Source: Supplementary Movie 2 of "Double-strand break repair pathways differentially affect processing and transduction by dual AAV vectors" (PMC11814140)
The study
The authors ask which human host-cell factors, including DNA repair proteins, influence how recombinant adeno-associated virus (rAAV) vector genomes are processed and expressed in the nucleus of cultured cells.

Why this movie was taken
It is one of six live movies, three with B02 (an inhibitor of the repair protein Rad51; Movies 1-3) and three with the solvent DMSO (Movies 4-6). This is a B02 movie. Human U2-OS cells stably express nuclear LacI-mNeonGreen, which binds the lacO repeats carried by the vector genome once it is double-stranded; unbound protein also fluoresces. Cells were pretreated with B02 (probably 10 µM; the unit is garbled) for 8 h, then given 1e6 vector genomes per cell of AAV2/2.lacO.CMV.mScarlet with B02. Only mNeonGreen is shown, in greyscale, one panel. Each frame is a maximum projection of a 10-micron stack, taken every 6 min from 4 h after transduction. The movie was cropped and registered to stabilise the nucleus, so black wedges at the edges are likely processing artefacts. There are 311 frames, about 31 h if none were dropped; exact start and end times are not given. No clock or scale bar is visible in the frames supplied.

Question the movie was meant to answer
How do labelled vector genomes behave over time in the nucleus of a B02-treated cell?

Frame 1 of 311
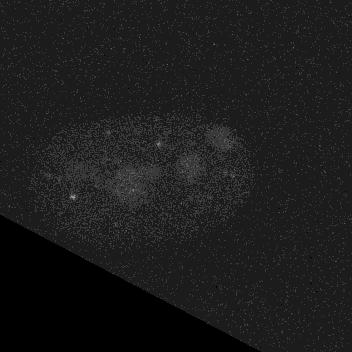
This U2-OS nucleus has only just begun to meet the vector, and few of its genomes, if any, are yet readable by the reporter. rAAV particles enter by endocytosis, reach the nucleus and release single-stranded DNA. Host polymerases then copy the second strand, or complementary plus and minus strands anneal. Only double-stranded lacO repeats recruit LacI-mNeonGreen, so a focus reports a converted genome or a cluster of them, while capsids and single-stranded genomes stay invisible. Rad51 normally coats single-stranded DNA and drives homologous strand exchange; B02 impairs this, so the movie tests how genomes appear, move, grow or merge when that activity is reduced. Without the DMSO movies, no behaviour here can be pinned on B02.

At about 4 h, most reporter is probably unbound, filling the oval nucleus as a weak haze. Several broad, soft-edged brighter patches are probably nucleoli, where nuclear-targeted fusion proteins often collect; they are too large and diffuse to suggest single genomes. Two compact foci stand out, with a few fainter candidates, one of them over a patch. They may be the first double-stranded genomes, but small LacI aggregates could look the same; persistence and growth would favour genomes.

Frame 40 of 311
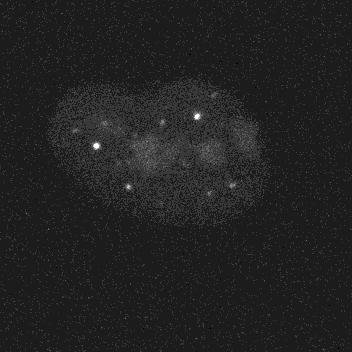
The nucleus is now turning vector genomes into readable double-stranded DNA, and a few sites are pulling well ahead of the rest. Over roughly 3.9 h (to about 8 h after transduction), several more faint foci become visible, mostly in the first two hours. Afterwards their number changes little, while two foci brighten strongly. The brightest, near one end of the nucleus, probably continues from the first frame and intensifies early; the second is clear by midway and catches up later. This persistence and growth strengthen the case for genomes, though growing LacI aggregates are not excluded.

The unbound reporter also increases, by roughly 60% over the first 3 h, before dipping slightly. The cell is probably making more LacI-mNeonGreen, so some brightening could be fuller operator binding. A larger pool should lift every focus, however. Strong growth at only two sites more likely means genomes converting or gathering there. rAAV lacks rep and helper functions, so true replication is unlikely. No merger can be followed at this sampling.

Both bright foci lie outside the presumed nucleoli. The nucleus also rounds up, turns, then spreads again with an indentation, probably from cell movement, so most dim foci cannot be tracked individually.

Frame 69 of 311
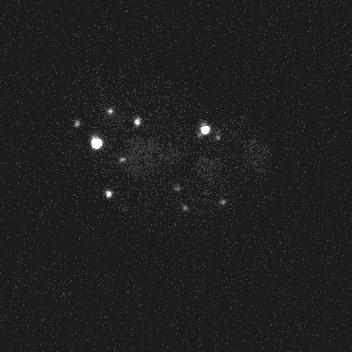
The nucleus is now concentrating reporter at a limited set of vector sites, and the unbound pool appears to be running down. By about 10.8 h after transduction, the two leading foci have grown brighter and broader, although saturation exaggerates their size. Several lesser foci also strengthen, while the total rises little, to about ten. Growth is therefore mainly at established sites, probably through further genome conversion or local clustering.

Meanwhile, the nucleoplasmic and presumed nucleolar haze fades, most clearly in the second half. New lacO repeats may be titrating free LacI-mNeonGreen; bleaching could contribute but would not by itself brighten foci. If free reporter becomes limiting, focus brightness will under-report genome number, and faint genomes may be missed.

Small foci appear beside one leading focus midway; later one remains separate and the large focus has a faint shoulder. This could reflect clustering, but overlap in the projection could look the same, so no merger is established. The nuclear indentation also relaxes.

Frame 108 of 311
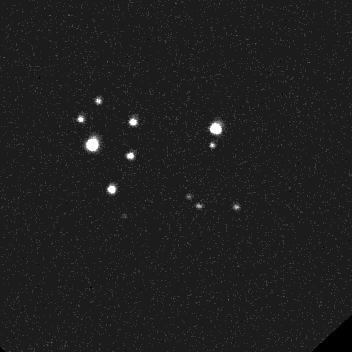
The nucleus has now put nearly all its visible reporter onto vector sites, and those sites keep gaining it. The last of the haze, presumed nucleoli included, disappears within about 0.6 h, completing a decline that was already under way rather than dropping suddenly. Several intermediate foci brighten meanwhile, which fits titration and suggests that the nucleolar patches held exchangeable, unbound LacI-mNeonGreen. Bleaching could still add to the loss, and some free protein may remain below the display threshold.

From then until about 14.7 h after transduction, roughly a dozen foci persist, and the intermediate ones brighten by about a quarter to a third although no haze remains to draw on. Newly made reporter is probably captured as it appears, so this growth need not mean more converted genomes.

The foci largely keep their relative arrangement, as expected for DNA confined by surrounding chromatin. The shouldered focus becomes elongated, then round, before a small focus emerges beside it. If this is the same neighbour, it overlapped or touched transiently rather than fusing. Another small focus nears the other leader, then separates, so proximity alone does not produce lasting merger here.

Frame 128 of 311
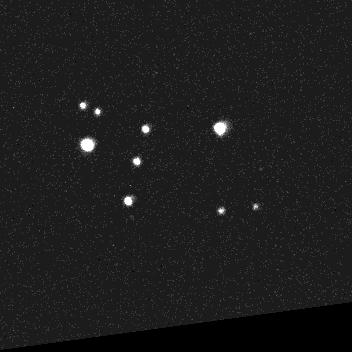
The vector sites are now coming together, and at least one pair has probably fused. Two dim foci hover near each other for most of an hour, even parting slightly, then close within about 0.3 h into one elongated spot and soon a single compact focus. It carries about the summed signal of the two, as joining predicts, and stays single for the remaining 0.9 h or so, to about 16.7 h after transduction. That persistence favours joining over a brief overlap in the projection. Stacking in depth would give the same sum and remains possible.

The second leader's small neighbour also closes in, lingers at its edge for roughly an hour, and is now only a pointed bulge. Earlier near-contacts separated, so this one is still provisional.

Visible foci fall from about twelve to ten by clustering, not genome loss, so focus number increasingly under-reports genome number. Chance encounters in moving chromatin may bring genomes together; protein bridging, possibly including LacI itself, or DNA joining could then hold them. If B02 is effective, such clustering does not require full Rad51 activity. Other foci remain distinct with little brightening.

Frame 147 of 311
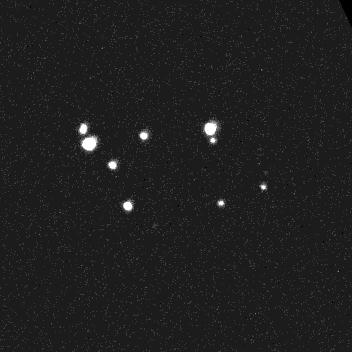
Vector sites are drawing closer around one leading focus, but contact still does not guarantee fusion. A dim pair beside that leader stays separate for most of the interval. In the last 0.6 h or so the two close on each other and on the leader, and by about 18.6 h after transduction they form one elongated spot almost touching it. Another focus drifts steadily toward the same leader while the focus beyond it roughly holds its distance, so local chromatin movement explains this better than uniform nuclear shrinkage, though tilting in depth could contribute.

The second leader's neighbour had not merged: it reappears, changes sides, disappears into the leader's outline and emerges again. Such prolonged proximity suggests a loose tether or a shared chromatin pocket that keeps the two nearby without joining them.

The pair that probably fused earlier elongates once, briefly, but never splits. Most foci brighten by about a tenth. The dimmest gains about 30% as a very faint focus comes to lie beside it. No haze returns, so sites are probably still taking up new reporter, with no sign of genome loss.

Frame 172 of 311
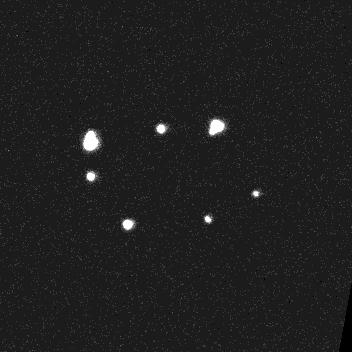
Contact between vector sites is now becoming lasting at both leading foci, cutting the clearly separate bright foci from nine to seven by about 21.1 h after transduction. The elongated pair reaches its leader within 0.4 h and never visibly separates again. It first projects as a distinct lobe, swings around the leader's edge, then sinks into a pear-shaped outline. This sustained shared motion favours physical attachment, although overlap in depth and saturation still hide whether the contents mix. The second leader's neighbour also stays attached or overlapping, briefly disappearing and then reappearing as a bulge, so full fusion remains unproven.

Two very faint foci, each beside a brighter one on other parts of the nucleus, also close in and are no longer seen after about 1.1 and 1.5 h. They probably joined those neighbours, though dimming out of view is possible.

All seven sites brighten together, by about a fifth to a half, mostly in the first two hours. The two faint foci are too weak to supply this. Because distant sites rise in step, newly made reporter is a likelier common cause than conversion at each site, though a focus change could contribute. Two other foci change their distance from the first leader without joining it, which fits wandering chromatin with occasional capture.

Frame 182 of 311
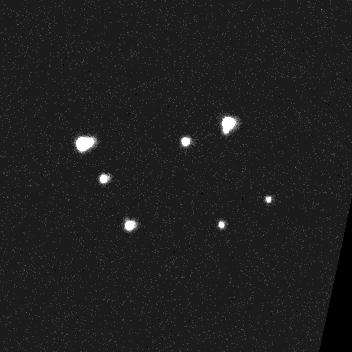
Vector genome sites at both leading foci stay joined but do not blend, while the surrounding chromatin keeps shifting. In this hour, to about 22.1 h after transduction, the first leader's lobe almost disappears into a rounder outline, then re-emerges and ends up facing the nuclear interior, roughly a quarter turn from where it began. The other foci do not rotate with it, so the two parts probably pivot locally on a flexible protein or DNA link, although rolling in depth could look similar. The returning lobe argues against complete coalescence. The second leader's neighbour likewise remains a small bulge.

The focus between the leaders moves away from the first and toward the second, mostly in the last half hour, without contact. The leaders also spread apart somewhat, so nuclear stretching or tilting probably contributes alongside local chromatin motion.

All seven bright foci persist at similar brightness, giving no sign of genome loss or of new sites, though scarce free reporter could hide the latter.

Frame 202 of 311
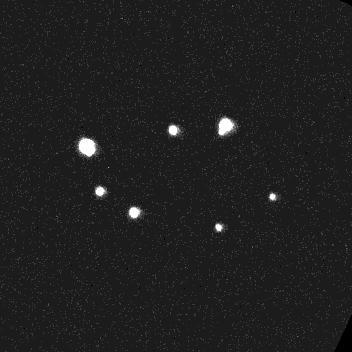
Vector genome sites are still wandering in their chromatin surroundings, and a new pair is converging without yet touching. Up to about 24.1 h after transduction, the two foci on the first leader's side of the nucleus at first hold apart or separate slightly. They then close more than a third of their gap within about 0.7 h, through movement of both. The leaders' spacing changes little, so local chromatin motion explains this better than whole-nucleus contraction, although tilting in depth could contribute.

Elsewhere, the focus between the leaders approaches the second twice and retreats both times, ending somewhat farther away. Its earlier approach was therefore a reversible excursion, not the start of capture.

The first leader's lobe pivots, then largely disappears into a compact outline. Because it has re-emerged before, this may be overlap rather than mixing. The second leader's bulge persists, supporting a lasting link. All seven sites remain at similar brightness, with no haze returning, so neither genome loss nor reporter release is evident.

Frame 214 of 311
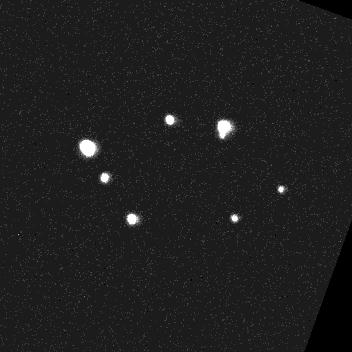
Vector genome sites keep exchanging neighbours without new capture: the converging pair has parted. Up to about 25.3 h after transduction, one member moves abruptly toward the first leader, between roughly 0.2 and 0.4 h into the interval. It shortens that gap by about a third, then lingers nearby without touching. Its gap from its former partner widens in the same step and stays wide, so that convergence was another reversible excursion. The leaders' spacing hardly changes, which fits local chromatin motion, though shifts in depth are hidden in the projection.

The first leader's lobe re-emerges twice, pointing first roughly toward the approaching focus and later toward the nuclear interior, before sinking back into a compact outline. Its earlier disappearance was therefore overlap, not lasting mixing. The second leader's bulge also vanishes and returns in a new position. Both composites probably remain flexibly linked, with their parts still pivoting.

All seven sites persist at similar brightness without returning haze, so genome loss or reporter release remains unsupported.

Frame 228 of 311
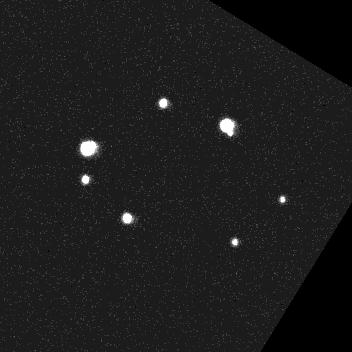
Vector genome sites are still mobile, and the focus that recently neared the first leader now moves around it without being captured. Up to about 26.7 h after transduction, it first shifts slightly toward the nuclear interior, then swings back through about 50° around the leader, with its projected spacing staying within about a fifth. The wider constellation does not turn with it, so this is local movement. A loose tether or shared chromatin pocket could hold it there, but chance motion and hidden depth could look similar.

The focus between the leaders moves away from the second over about 0.6 h, drifts back to its starting distance, then retreats again to end about a quarter farther away. On the opposite side, the two dimmest foci later shift in the same direction, one farther than the other. These moves come at different times, and the leaders' spacing barely changes, so regional chromatin shifts explain them better than uniform nuclear stretching.

Both composites' lobes sink and re-emerge in new orientations, again favouring flexible linkage over mixing. All seven sites persist. The smaller ones dim by a few per cent, too little to indicate genome loss.

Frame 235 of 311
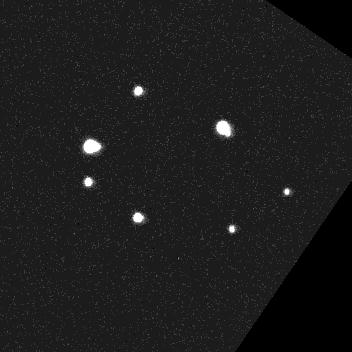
Vector genome sites are still being carried by local chromatin movement, and no new capture follows. Over about 0.7 h, to roughly 27.4 h after transduction, the focus between the leaders keeps drifting away from the second. It widens that gap by more than a third and nears the first leader by less than a fifth. This retreat is gradual. One of the dimmest pair, by contrast, shifts toward the nuclear interior within about 6 min, then holds its new place while its partner moves less. Such a step may reflect a sudden chromatin rearrangement, though nuclear deformation or tilting could contribute. The leaders' spacing changes only about 5%, so uniform stretching explains neither movement.

The focus beside the first leader stays close without touching, still compatible with a loose tether. The first leader's lobe re-emerges toward the interior, while the second's bulge swings out by roughly 60° and back, suggesting constrained pivoting rather than mixing. All seven sites persist at similar brightness.

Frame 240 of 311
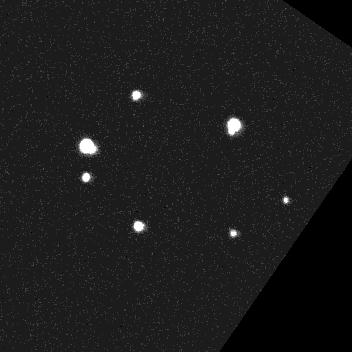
Vector genome sites keep being displaced by the chromatin around them, and this time the leaders themselves move apart. Their spacing grows by about 11% over 0.5 h, to roughly 27.9 h after transduction. Most of that comes within 0.1-0.2 h, as the second leader shifts outward, also away from the focus between the leaders. The dimmest pair does not spread and the gap from that intermediate focus to the first leader barely changes, so a local chromatin shift explains this better than uniform nuclear expansion, though stretching or tilting could contribute.

The focus beside the first leader closes about a quarter of its gap within 0.2 h, then retreats partway without touching. Another close approach without capture fits a loose tether or chance motion.

The second leader's bulge swings by roughly 90° within one 6-min step, then holds its new side. The first leader's lobe briefly sinks, then reappears. Both composites therefore still look flexibly linked rather than mixed. All seven sites persist without clear brightness change.

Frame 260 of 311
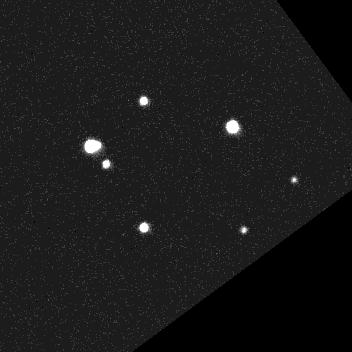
Vector genome sites now dim together, while the focus beside the first leader twice comes close without joining. Up to about 29.9 h after transduction, the dimmest pair loses roughly 15-20% of its signal and the other sites about 5-10%, which saturation probably understates. Simultaneous fading at all seven points to a shared cause, such as bleaching, falling reporter supply or a focus shift, more than to genome loss at each one.

The neighbour swings roughly 40° around the first leader toward the nuclear interior. Its gap first narrows, then reopens past its starting value, and finally closes by about a third in the last 0.3 h. Other gaps change far less, so this is local movement. Staying close for hours while changing side strengthens the case for a loose tether or shared chromatin pocket, though depth is hidden.

The first leader's lobe pivots, sinks and re-emerges, still favouring flexible linkage. The second leader's bulge, by contrast, disappears by midway and stays hidden for about an hour. Its contents may be mixing or compacting, but it could simply lie above or below the leader. The dimmest pair spreads about 14% early and largely holds that spacing, as a regional chromatin shift could produce.

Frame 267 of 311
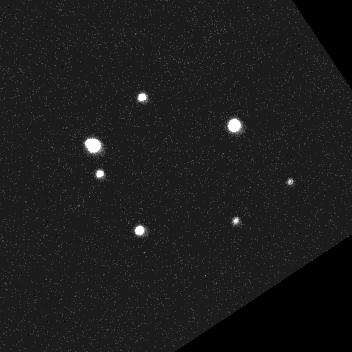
The focus beside the first leader has again come close without being captured. Up to about 30.6 h after transduction, it stays near its starting distance, then backs off unevenly. The gap ends about a quarter wider, much of that in the last 6 min. It also swings back roughly 25° around the leader, away from the nuclear interior, with a brief reversal. The leaders draw about 7% closer midway but regain their spacing, so they do not explain the neighbour's retreat. A loose tether remains plausible, but it must be slack and, so far, does not draw the two together.

The first leader's lobe pivots about 90° within 0.2 h to the side facing away from this neighbour, wavers, then sinks into a rounder outline. The second leader stays nearly round apart from a slight late elongation, so mixing and hidden overlap remain unresolved.

One of the dimmest pair shifts inward, probably with local chromatin. The shared fading continues, by roughly a tenth in that pair and less elsewhere; bleaching, depth or loss of bound reporter could explain it. All seven sites remain visible.

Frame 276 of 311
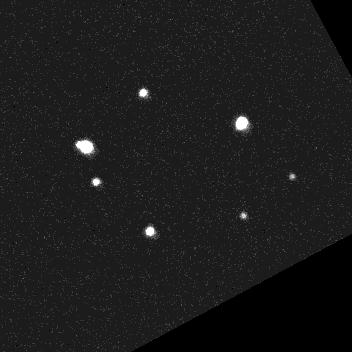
The chromatin around the vector sites now shifts unevenly: the two leaders move apart while the dimmest pair draws together. The leaders' spacing grows about 11% by roughly 31.5 h after transduction, with a step between about 0.6 and 0.8 h into the interval. In that same window the dimmest pair, which had first spread, closes by about 14%. Opposite changes at the same time rule out simple uniform nuclear expansion, but a shared deformation or tilt of the nucleus could drive both.

The focus beside the first leader wavers, then ends about a quarter farther away, mostly in the last 6 min. Any tether must therefore be slacker than it seemed, and loose confinement or chance proximity fits equally well.

The first leader's lobe re-emerges on the side facing away from the second leader, and the second leader repeatedly elongates. Its earlier round phase therefore probably hid overlap rather than complete mixing. All seven sites persist but keep dimming: the faint pair loses about 13-21%, the rest up to about 8%. Such shared fading suggests bleaching, focus or less bound reporter, not loss of particular genomes.

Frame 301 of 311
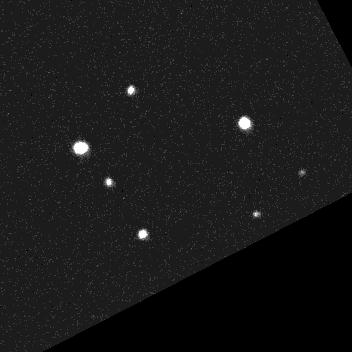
Vector sites in the nucleus keep losing signal together while chromatin carries them about. Over the interval, which ends near 34.0 h after transduction, one of the dimmest pair loses about a quarter of its brightness and the other sites roughly 6-16%. The fall is gradual and no haze returns, so reporter is not visibly released into the nucleus. Bleaching, depth or reporter turnover could explain it better than loss of DNA at every site at once.

Between about 1.7 and 2.1 h into the interval, the leaders spread about 5% while the two foci that span the constellation's width draw about 10% closer, partly recovering by the end. Nuclear tilt or a brief deformation could do both, but so could local shifts of a few foci. In the same window, the unpaired focus beyond the first leader's neighbour shifts toward that neighbour, closing about a quarter of their gap, without contact. The neighbour itself approaches the first leader early, then wavers and ends about a fifth farther away, further weakening the tether idea. The focus between the leaders nears the second slightly, then retreats during the second half.

The first leader's lobe pivots to the side away from its neighbour, stays there for roughly an hour, then sinks into an oval. All seven sites persist.

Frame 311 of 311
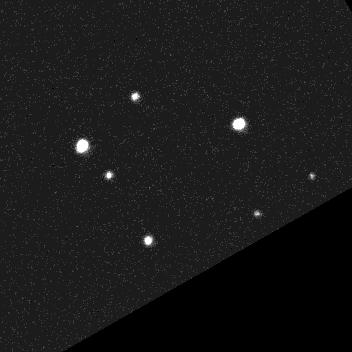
The recent convergence between vector sites is undone, so chromatin motion is still bringing genomes near one another without joining them. Up to about 35.0 h after transduction, the first leader's neighbour and the unpaired focus beyond it part gradually, widening their gap by about 22%. The neighbour also closes on the first leader by about 11%, without touching.

The leaders' spacing shrinks about 4% while the outermost dim focus moves roughly 18% farther from the second leader. Local chromatin shifts explain these opposing changes better than uniform nuclear shrinkage, though tilt could contribute. The first leader stays oval as its long axis swings, again suggesting linked parts that pivot.

All seven sites persist, though total focus signal falls about another 5%, to roughly a third below its level at 24 h. In this B02-treated nucleus, genomes became readable early, clustered by about 21 h, then stayed distinct and mobile for some 14 h. Scarce free reporter may hide later conversion, the late fading is not specific to any site, and only comparison with DMSO cells can show whether B02 matters.

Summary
In this nucleus, a few sites convert or gather rAAV genomes. LacI-mNeonGreen reports them only once their lacO repeats are double-stranded. At about 4 h after transduction, unbound reporter fills the nucleus and presumed nucleoli, with two compact foci and a few faint candidates. The haze grows by roughly 60% until about 7 h. By about 8 h more foci are visible and two leaders dominate. The haze then drains over some three hours and is undetectable by about 11.5 h, probably because lacO repeats titrate the free protein. About a dozen foci persist to 14.7 h. Clustering then reduces the clearly separate bright foci to seven by about 21 h: one pair probably fuses near 16 h, others join the leaders, and two very faint foci disappear into brighter neighbours. All sites brighten together until about 24 h, then fade together, total focus signal falling by about a third. The seven sites persist to about 35 h and move with their chromatin surroundings, approaching and parting without further lasting capture, while the leaders' lobes pivot. Neither focus number nor brightness therefore equals genome number.

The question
The movie answers this partly. In this B02-treated nucleus, labelled sites appear early, brighten strongly, cluster, then stay distinct and mobile. Frame 1 against frames 40 to 108 shows appearance and growth; frames 128 to 172 show clustering; frames 214, 260 and 311 show seven persistent sites. B02 inhibits Rad51 strand exchange in vitro (PMC4074124), so clustering happens despite B02, although residual Rad51 activity was not measured here. The authors present these movies as genome concatenation; this one shows clustering, and cannot show DNA joining. Haze also drains as foci appear in the three DMSO movies, so that is not specific to B02. Saturated focus area peaks at least about twice as high in each B02 movie as in the DMSO movies, which is consistent with larger foci under B02. With one nucleus per movie, unequal starting reporter, possibly unequal display scaling and one DMSO movie still brightening at its end, this is only suggestive. Transgene expression is not shown.

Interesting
First, joined sites seem not to mix: the first leader's lobe sinks and re-emerges for hours. Flexible DNA or protein links are likelier than liquid fusion. Confidence is moderate, because depth is hidden. Two differently labelled vectors, unsaturated 3D imaging and a LacI mutant unable to tetramerise would test this and reporter bridging.

Second, all seven sites rise by about half from 14.7 to 24 h without any haze to draw on, then fade in step. New reporter captured as it is made could drive the rise; bleaching, reporter turnover or a focus shift could drive the fall. A DMSO nucleus (Movie 6) fades even more once its haze has gone, so fading need not involve B02. Confidence that the cause is shared is moderate. Total nuclear intensity, a vector lacking lacO, IPTG release, varied illumination and varied reporter levels would separate these.

Third, the constellation spreads between frames 128 and 311: the leaders' spacing grows about 18%, and most other gaps widen, without any division. The nucleus may be growing or flattening, perhaps while arrested by vector DNA or B02. Confidence is low to moderate, since the scale is unverified and a non-dividing cell may have been chosen. A nuclear volume marker and cell-cycle reporter, with mock and DMSO controls, would test it.

